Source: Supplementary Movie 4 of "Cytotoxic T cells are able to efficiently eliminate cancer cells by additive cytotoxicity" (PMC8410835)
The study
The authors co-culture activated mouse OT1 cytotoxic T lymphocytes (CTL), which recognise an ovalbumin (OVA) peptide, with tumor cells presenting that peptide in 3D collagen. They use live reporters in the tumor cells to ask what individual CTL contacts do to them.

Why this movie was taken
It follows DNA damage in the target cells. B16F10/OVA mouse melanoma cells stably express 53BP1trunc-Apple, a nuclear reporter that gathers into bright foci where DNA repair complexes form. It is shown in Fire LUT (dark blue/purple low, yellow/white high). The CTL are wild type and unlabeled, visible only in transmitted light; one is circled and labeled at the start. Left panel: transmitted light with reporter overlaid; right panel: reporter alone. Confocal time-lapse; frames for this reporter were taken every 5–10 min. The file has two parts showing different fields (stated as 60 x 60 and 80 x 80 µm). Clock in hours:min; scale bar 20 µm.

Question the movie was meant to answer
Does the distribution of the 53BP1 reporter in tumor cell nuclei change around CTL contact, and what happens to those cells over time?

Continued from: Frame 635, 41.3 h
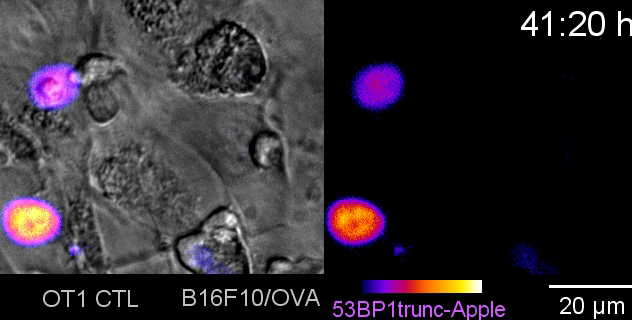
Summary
CTL that recognise a target can release perforin and granzymes; granzyme-activated nucleases can break DNA, and 53BP1 gathers where breaks are repaired. Here, 53BP1trunc-Apple showed melanoma cells following different courses beside CTL.

In the first field, the oval nucleus began diffuse. After round CTL-like cells passed against it (03:20–03:40), it made two brief foci (05:20–06:10 and 06:30–06:50). Spots returned from about 11:10 and, with CTL-like cells on its flank from 12:50, rose to about fifteen at 16:50–17:00. They thinned slowly, with a few left at 23:00–24:20 and none from 25:40. Faint speckling returned at 27:40–29:20, but the nucleus was diffuse, smooth and full-sized at 35:30. Two neighbours died: probably the dim-nucleus cell, rounding by 18:00–18:20 after a CTL-like body overlay it at 15:50, and a very bright cell condensed by 31:40.

In the second field, cell 2 was diffuse until about 10:00. A CTL-like cell reached its gap with cell 1 at 07:30; faint spots followed from 10:20, two foci by 12:50, and one dominant focus from 16:00 that lasted many hours. CTL-like bodies overlay cell 2 at 16:00, 21:10, 26:00, 30:00 and 30:40. Foci cleared briefly at 32:40, then weak ones returned by 35:40. The cell contracted at 40:20, its nucleus was two-lobed at 41:00, and border and reporter were lost by 41:20; the movie labels this apoptosis. Probable cell 1 had only weak, transient foci and left the field alive by 40:40.

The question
Partly answered. The reporter does redistribute from diffuse to focal in cells near CTL, and two fates follow: foci resolve and the cell survives (first field, 16:50 to 35:30), or foci largely persist and the cell dies (second field, 12:50, 18:40, 41:00–41:20). In both cells a close CTL approach precedes the first foci by about two to three hours. Causation is not shown: contacts and hits are hard to see in transmitted light, one neighbour had a focus from the start, and no CTL-free or antigen-negative control appears. Two selected cells cannot establish that persistence predicts death, or that damage, rather than other granzyme effects, killed cell 2. The repeated encounters fit a need for multiple hits, as reported in other work (PMC7386628), but hits were not measured here.

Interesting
1. A second-field neighbour went from smooth at 36:40 to condensed at 37:00 and leaking by 38:20 without visible foci. Rapid caspase activation may bypass or dismantle the repair response. Moderately sure of death, unsure foci were absent between frames. Test: faster imaging with caspase and calcium reporters, with or without caspase inhibition.

2. Cell 2's nucleoplasmic reporter nearly emptied while foci persisted (25:40–30:20), then returned by 31:40. A reversible leak, sequestration at a large lesion, altered reporter turnover or nuclear flattening could explain this. A companion movie shows a nuclear reporter leaking after CTL contact with or without apoptosis, so a leak deserves testing first. Low confidence. Test: three-dimensional imaging with an inert nuclear marker, plus photobleaching recovery.

3. A lower neighbour whose focus was gone by 04:50 divided (16:20–16:40), and one daughter is the cell in item 1, dying about 20 hours later. An earlier focus need not block proliferation, but damage inherited through mitosis might sensitise daughters; a fresh CTL hit on the daughter is at least as likely. Fairly sure of division and the track, unsure of any link, since the focus may have been spontaneous. Test: track lineages with a cell-cycle reporter, comparing daughters' survival, micronuclei and sequenced clones with and without CTL exposure.

